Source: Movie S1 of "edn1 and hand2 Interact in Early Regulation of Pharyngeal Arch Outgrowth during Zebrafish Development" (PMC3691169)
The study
The authors use zebrafish edn1 and hand2 single mutants and edn1;hand2 double mutants to ask how these two genes affect the size and shape of the first two pharyngeal arches (arch 1, mandibular; arch 2, hyoid) in the early embryo.

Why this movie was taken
Still images at separate stages could not show how individual cells behave in the ventral first arch, so living embryos were filmed on a spinning disk confocal. fli1a:EGFP (shown in grey) marks the neural crest-derived mesenchyme of the arches. Each frame is a confocal projection. Four panels: A wild type, B edn1 mutant, C hand2 mutant, D edn1;hand2 double mutant. The white arrow in each panel follows one manually tracked cell. The printed clock runs from 24.00 to 31.25 hpf (hours postfertilization), 30 frames, so about 15 min per frame. In the paper's related still images dorsal is up and anterior is left. Scale bar 50 µm.

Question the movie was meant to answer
Do cells of the ventral first arch move during this period, in which direction and how far, and does this differ among the four genotypes?

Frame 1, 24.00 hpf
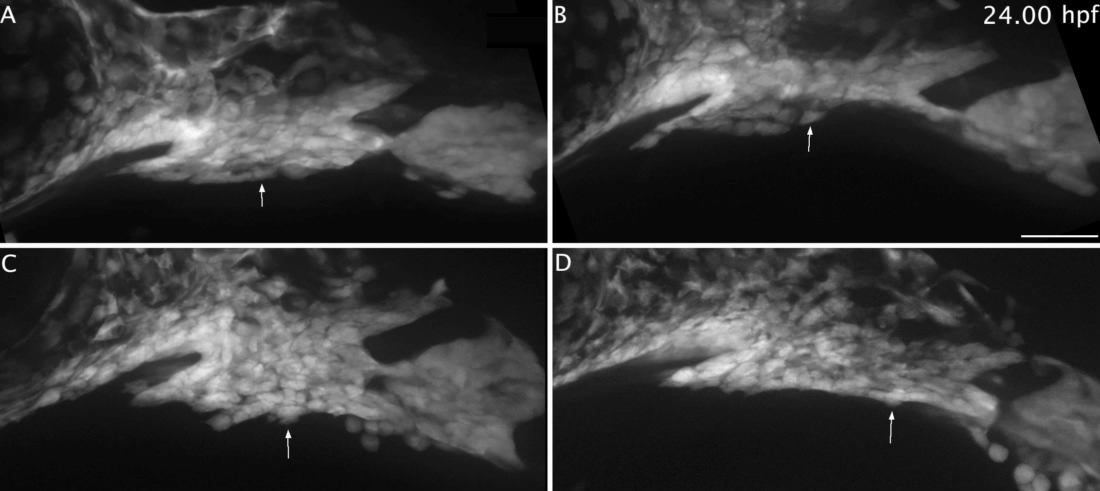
The first pharyngeal arch is a packed mass of cranial neural crest mesenchyme wrapped in ectoderm and endoderm, which are unlabelled here. Its ventral part will build the lower jaw. In other work, secreted Edn1 from ventral epithelia and arch mesoderm acts on crest cells through endothelin receptors and switches on ventral genes, including the transcription factor hand2. Losing edn1 therefore removes much of hand2 expression too, so the double mutant tests whether the two genes have separable or even opposing effects on arch shape.

At 24 hpf the crest has already populated arches 1 and 2 in all four embryos. fli1a:EGFP fills both, separated by a dark gap where the first pouch probably lies, while the anterior notch in arch 1 probably marks the forming mouth. fli1a also labels endothelium, which likely explains the thin bright strands dorsal to the wild-type arch.

The arches already differ: the edn1 mutant's ventral mesenchyme is a shallow strip, the hand2 mutant's is deep, and the double mutant's is long and fuller than the edn1 single's. Tracked cells sit at the ventral margin, toward arch 2 in the double mutant. Movement cannot be judged yet, and one cell per genotype, seen in projection, will only illustrate tissue behaviour.

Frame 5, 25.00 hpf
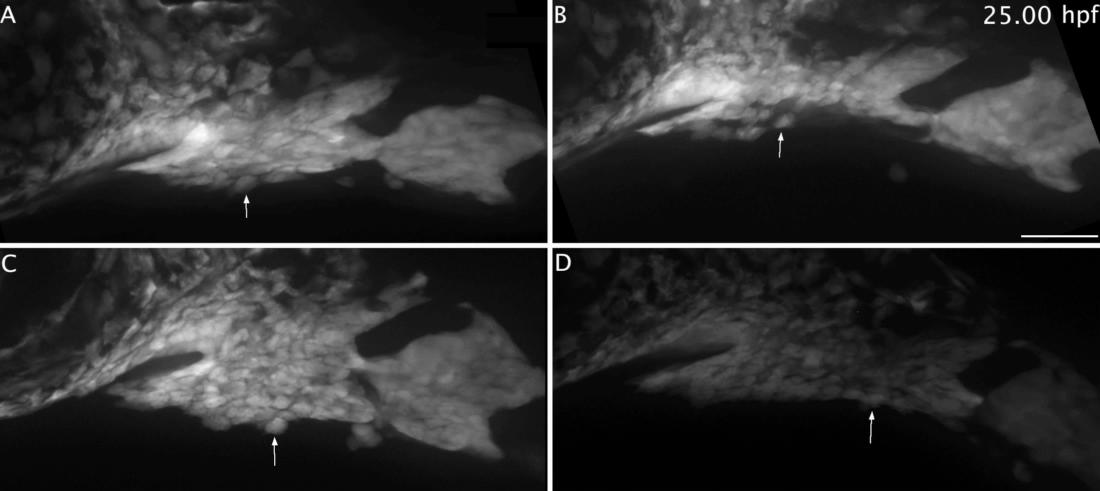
The ventral first-arch mesenchyme is moving anteriorly, toward the presumed mouth notch, and it does so in all four genotypes. Over this hour the tracked cells advance roughly 10 µm in wild type and hand2, 13 µm in the double mutant and 20 µm in edn1. Anterior travel therefore does not require either gene so far.

These are not purely individual migrations. Ventral neighbours of each tracked cell advance too, and the first-arch/hyoid boundary comes forward about 8 to 15 µm, most in the edn1 mutant, so part of each displacement is tissue carriage. Whole-embryo drift is an unlikely cause: in every embryo the mesenchyme bordering the notch hardly shifts, and tissue dorsal and anterior to the arch tends to move slightly backward. The arch is thus being squeezed between a hyoid pressing forward and a front that holds its place. The cells are probably displaced as a packed sheet; active crawling is possible but unproven. With one cell per embryo, edn1's larger shift is not evidence of faster migration.

The hand2 tracked cell now bulges, rounded, from the ventral margin, perhaps before division, though none is visible. The double mutant's uniform dimming is probably optical.

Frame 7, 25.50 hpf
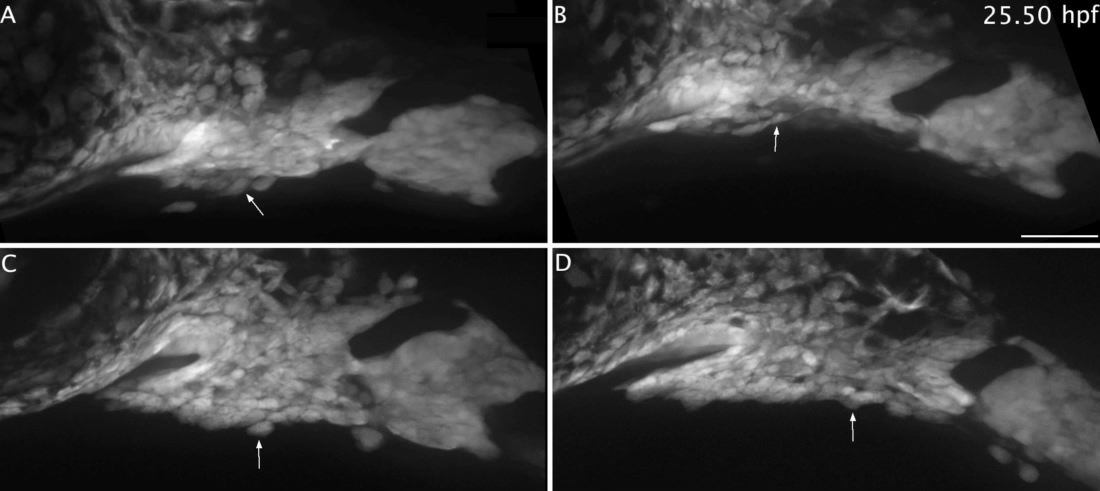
The ventral first arch is still shortening along its anteroposterior axis, but its cells advance unevenly. The wild-type tracked cell barely moves along the axis, while the hyoid arch behind it comes forward by about 7 µm. The edn1 cell gains only about 3 µm as its boundary advances about 8 µm. In these two embryos the posterior arch is closing up on the cell. In hand2 and the double mutant, the cells advance roughly 10 and 13 µm, outpacing both notch and hyoid (about 3 to 6 µm), so they shift within the arch. The hand2 cell moves mostly late, the double-mutant cell mostly early.

Such pauses and steps probably reflect local neighbour rearrangement in packed mesenchyme. edn1's earlier lead has not persisted, so it was not a stable genotype difference.

The bulging hand2 cell flattens into an oval against the margin without visible division, weakening that guess; it was probably rounding as it changed neighbours. In edn1, dim cells begin to show along the ventral margin just behind the tracked cell. The double mutant's abrupt rebrightening supports an optical cause for its dimming.

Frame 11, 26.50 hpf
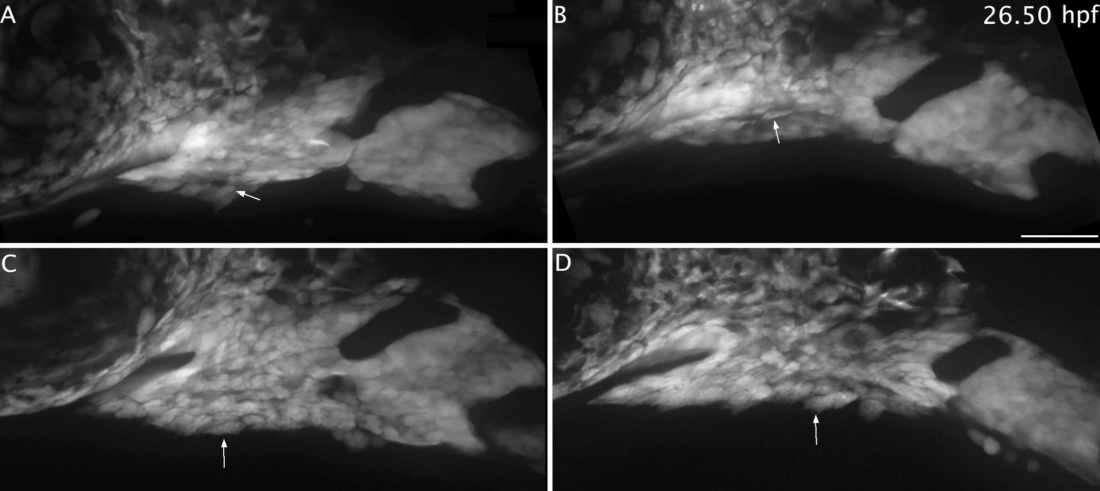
The ventral first arch keeps moving its mesenchyme anteriorly, but the genotypes now diverge. The tracked cell advances about 24 µm in the double mutant and 23 µm in hand2, both fairly steadily and faster than the hyoid behind (about 13 and 6 µm). Ventral neighbours keep pace at nearly 20 µm in both, and in the double mutant the ventral lip of the presumed mouth notch extends forward by about 24 µm, so the whole ventral sheet is sliding together rather than one cell crawling through it.

The wild-type cell gains only about 7 µm, no more than its hyoid boundary, and stretches into a pointed, ventrally bulging shape, which could be protrusive activity or passive stretching. The edn1 cell hardly advances while the boundary closes in by about 15 µm, so mesenchyme behind it is being compacted. It also no longer lies at the margin: a dim strip of cells now lies ventral to it, perhaps deeper cells emerging or local rearrangement.

More travel in both hand2-mutant backgrounds is suggestive, but edn1 also reduces hand2 expression, and each genotype is one embryo.

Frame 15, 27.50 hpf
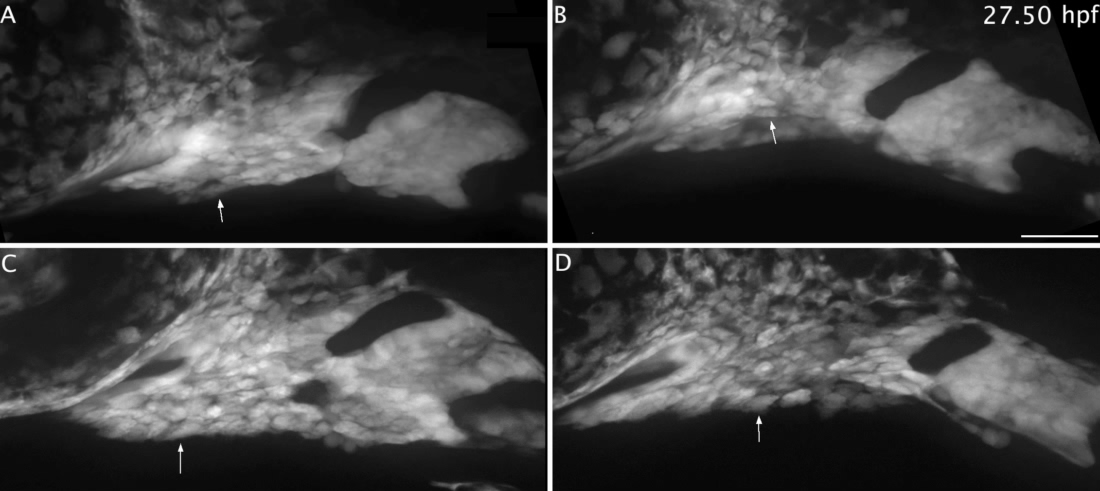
The ventral mesenchyme is sliding forward past the rest of the arch in both hand2-mutant backgrounds. The tracked cell advances about 29 µm in hand2 and 37 µm in the double mutant, while the first pouch behind it advances only about 8 and 15 µm. Each cell therefore gains roughly 20 µm on the pouch, and the hand2 cell has entered the ventral lip of the presumed mouth notch. Some of the double mutant's travel, especially around 27.25 hpf, is shared with the hyoid, so it is partly carriage. At its rear, first-arch cells lie dim and elongated, as if the tissue is thinning behind the sheet. In hand2, an unlabelled gap between ventral first arch and hyoid clears and is widest near 27.00 hpf, at roughly 240 µm², consistent with ventral mesenchyme leaving faster than the hyoid follows.

The wild-type cell advances about 11 µm, roughly twice its hyoid boundary, and flattens from a ventral bulge into the margin, probably as neighbours realign. The edn1 cell moves about 2 µm while its boundary advances about 12 µm; the dim strip ventral to it persists.

The contrast now spans several intervals, consistent with hand2 restraining anterior movement, with edn1 loss alone not reproducing it, but each genotype is still one embryo.

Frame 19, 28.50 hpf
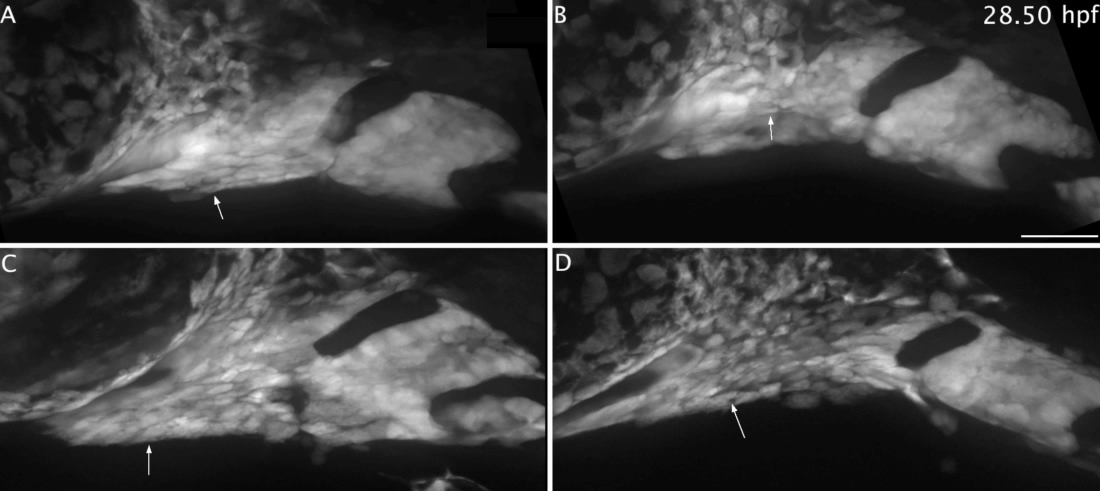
The ventral mesenchyme keeps sliding forward in both hand2-mutant backgrounds, but the double mutant slows. Its tracked cell advances about 17 µm, compared with 37 µm in the previous hour, and gains only about 8 µm on the pouch. The hand2 cell moves about 20 µm at a fairly even pace while its pouch moves about 7 µm, so it gains more within the arch.

Behind the double-mutant sheet the rear first-arch cells form drawn-out, parallel strands reaching toward the pouch, and the arch looks shallower there. No gap opens, so the tissue is probably stretching and rearranging rather than tearing. Elongated cells also line the hand2 ventral arch, suggesting alignment with the movement, though shape alone cannot separate crawling from being pulled. The hand2 gap in front of the hyoid shrinks by about a third as it is carried forward, so tissue is already closing in behind the sheet.

The wild-type cell moves about 3 µm and the edn1 cell hardly at all, while their hyoid boundaries each advance about 6 µm; in edn1 the closing-in has slowed. There the strip ventral to the cell is broader and brighter, so more cells are probably coming into view or moving in there.

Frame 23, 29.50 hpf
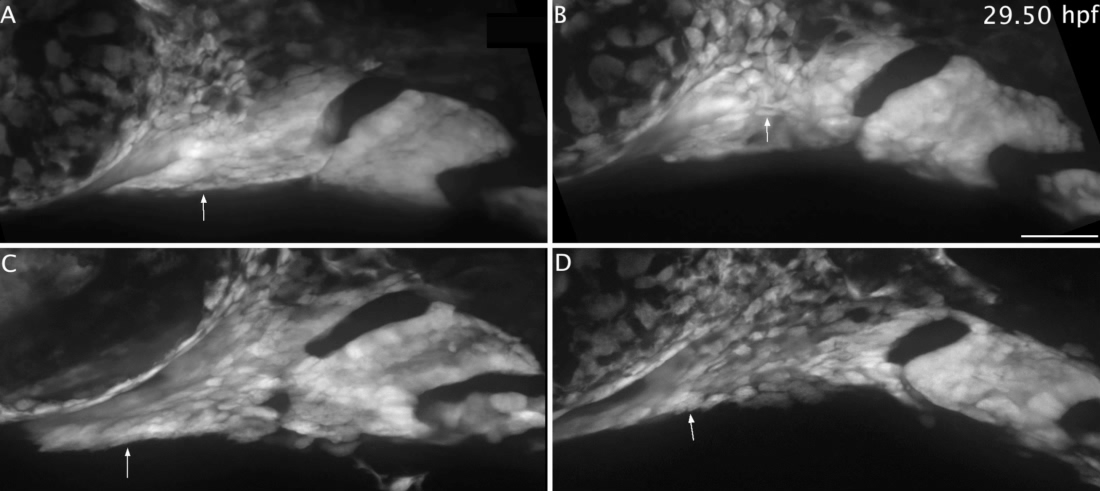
The double mutant's ventral mesenchyme resumes its forward slide, so the slowing I described in the last note was a pause. Its tracked cell advances about 27 µm while the first pouch moves about 6 µm, starting fast and slackening late. The cells trailing toward the pouch stay drawn out in parallel strands, which suggests the tissue keeps stretching behind the sheet.

The hand2 cell advances about 14 µm in fairly even steps, against about 6 µm for its pouch. The unlabelled gap between the ventral first arch and hyoid shrinks to about half its area while moving forward roughly 9 µm. Ventral tissue is therefore outrunning dorsal tissue even at the arch's rear, and the hyoid border follows closely enough to start closing the space. Both fit an arch shearing as a sheet rather than one cell crawling.

The wild-type cell gains about 7 µm, a little more than its hyoid boundary, along a smooth ventral margin. The edn1 cell moves only about 2 µm and stays covered ventrally by other mesenchyme. The contrast still favours hand2 restraining movement, within the limit of one embryo per genotype.

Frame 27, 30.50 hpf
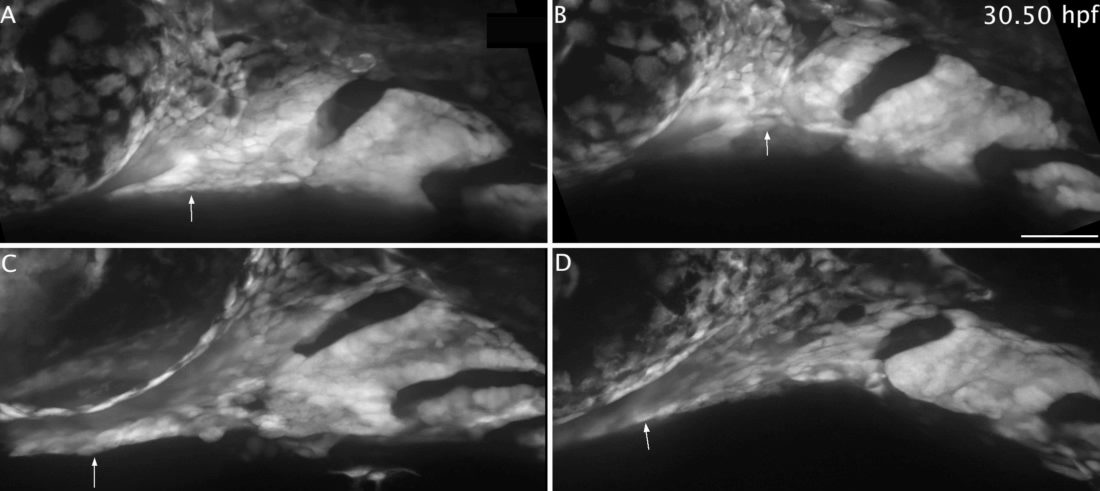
The two hand2-mutant backgrounds keep shearing their ventral mesenchyme forward. The tracked cell advances about 22 µm in hand2 and 29 µm in the double mutant, against roughly 8 and 11 µm for their pouches. The hand2 cell covers nearly half its distance in the last quarter hour. The double-mutant cell moves fast, slows sharply and then resumes, so these remain uneven steps.

In hand2, the unlabelled gap between ventral first arch and hyoid moves forward but narrows to an irregular slit as cells come to lie across it. The sheet is therefore not tearing from the hyoid; probably neighbours rearrange to fill in behind it. The double mutant's ventral cells lie flatter along a smoother, concave margin, consistent with continued stretching.

The wild-type cell gains about 8 µm, a little more than its hyoid boundary. The edn1 cell makes no anterior progress but shifts ventrally by about 9 µm as its boundary advances about 7 µm, as if mesenchyme arriving from behind is being deflected ventrally. The strip below it fades abruptly around 29.75 to 30.00 hpf, leaving the cell again near the bright margin. So rapid a loss weakens my suggestion of cells moving in there; it may partly reflect imaging depth.

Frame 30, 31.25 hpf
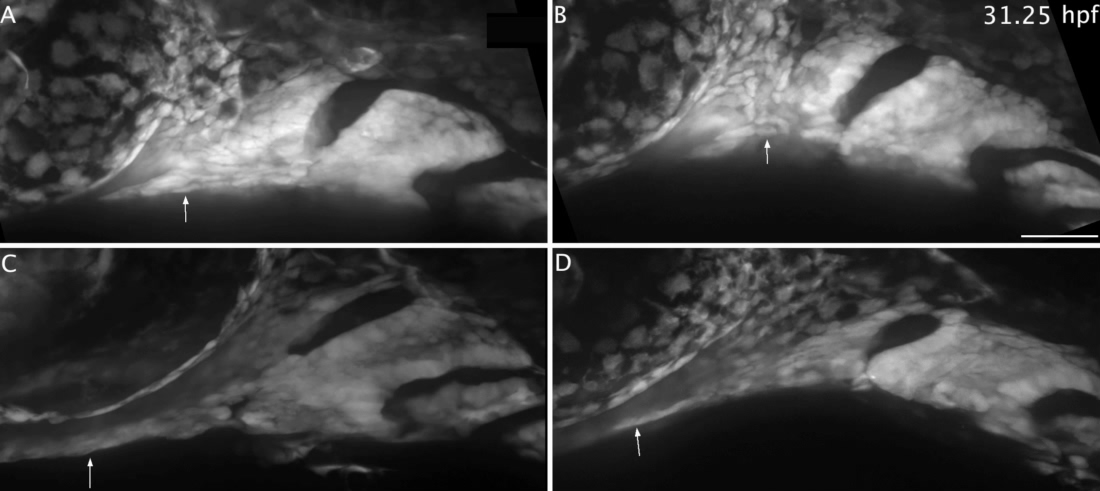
The marked cells slow in both hand2-mutant backgrounds, but the ventral sheet has not clearly stopped. The tracked cell advances about 3 µm in hand2 and 6 µm in the double mutant, whose movement falls mostly in the first quarter hour, while each pouch advances about 4 to 6 µm. In hand2, however, ventral cells just behind it still come forward by more than 10 µm, and the slit next to the hyoid moves with them, so trailing tissue is bunching up behind a slower front, probably by neighbour rearrangement.

The wild-type cell creeps about 4 µm forward among flat marginal cells; the edn1 cell makes no anterior progress but shifts another 5 µm ventrally.

Over all intervals the cells travelled roughly 50 µm in wild type, 30 in edn1, 130 in hand2 and 165 in the double mutant, carriage included. This fits hand2 restraining anterior sliding, even without edn1. Earlier work found arch hand2 expression missing in edn1-depleted embryos (PMC1523201), but hand2 also needs Bmp input (PMC4825933). Because edn1 and double mutants differ in hand2, their contrast suggests that some hand2 function survives, or acted earlier, in the edn1 mutant; single embryos cannot decide.

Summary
Fli1a:EGFP-labelled crest mesenchyme fills arches 1 and 2 in all four embryos by 24.00 hpf. Other work shows that Edn1 signals to ventral crest and helps switch on hand2 (PMC1523201). In this movie the flow converges: the hyoid and first pouch come forward while tissue dorsal and anterior to arch 1 tends to move slightly backward, so the travel is not embryo drift. In wild type this is mainly shared shortening: the ventral cell and the first-arch/hyoid boundary advance similarly, and marginal cells flatten by 29.50. In edn1 the cell nearly stops after 25.50 while the boundary keeps closing on it, compacting the rear mesenchyme; after 29.50 it shifts ventrally. In hand2 and the double mutant, ventral cells slide past the rest of the arch in uneven steps, clearly from 25.50 to about 30.50. By 29.50 they form a long, thin anterior projection, which persists at 31.25 although both marked cells slow in the last 45 min. The sheet probably shears and stretches with neighbour exchange; active crawling remains possible. The pattern fits hand2 restraining anterior movement, including when edn1 is absent.

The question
Yes, ventral cells move anteriorly in all four genotypes, but by different amounts. Comparing 24.00 with 31.25, net travel is about 50 µm in wild type, 30 in edn1, 130 in hand2 and 165 in the double mutant. Ventral neighbours show the same split (about 40, 30, 125 and 130), while movement falls off dorsally. Relative to the first-arch/hyoid boundary, the wild-type cell gains almost nothing, the edn1 cell loses about 45 µm, and the hand2 and double-mutant cells each gain roughly 80. The double mutant's extra travel is therefore mostly shared carriage. Frames 25.50, 27.50 and 29.50 show the divergence developing. The movie answers direction and distance clearly for these embryos, but the genotype comparison only partly: one projected embryo each, with marked cells starting from different positions.

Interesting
1. In edn1, the first-arch/hyoid boundary advances about 73 µm and the pouch's front edge about 53, but the tracked cell only 30. Rear mesenchyme could be intercalating dorsoventrally, moving deeper or dying. The compaction is fairly certain, the cause unknown. Photoconverted rear cells tracked in 3D, with a live death reporter, would separate these.

2. In hand2, an unlabelled gap between ventral first arch and hyoid, small at 24.00, is widest near 27.00, about half closed by 28.50 and a slit by 30.50. It may open because the sheet leaves faster than the hyoid follows, and it could hold arch mesoderm, endoderm or a vessel lumen. Its opening and closing are clear, its identity a guess. Mesodermal, endodermal and vessel reporters could identify it.

3. In the double mutant, first-arch cells behind the sheet become elongated while the hyoid stays compact. An anterior pull, or crawling ventral cells dragging their neighbours, could explain this. Folding oral ectoderm guides collective mandibular mesenchyme movement at later stages (36 to 48 hpf, PMC13155309), so unlabelled epithelium might steer it here too. The elongation is moderately certain, the mechanism open. Laser cuts ahead of or behind the sheet, mosaic protrusion imaging, an epithelial reporter and transplants of hand2-mutant crest into wild type would test force and cell autonomy.

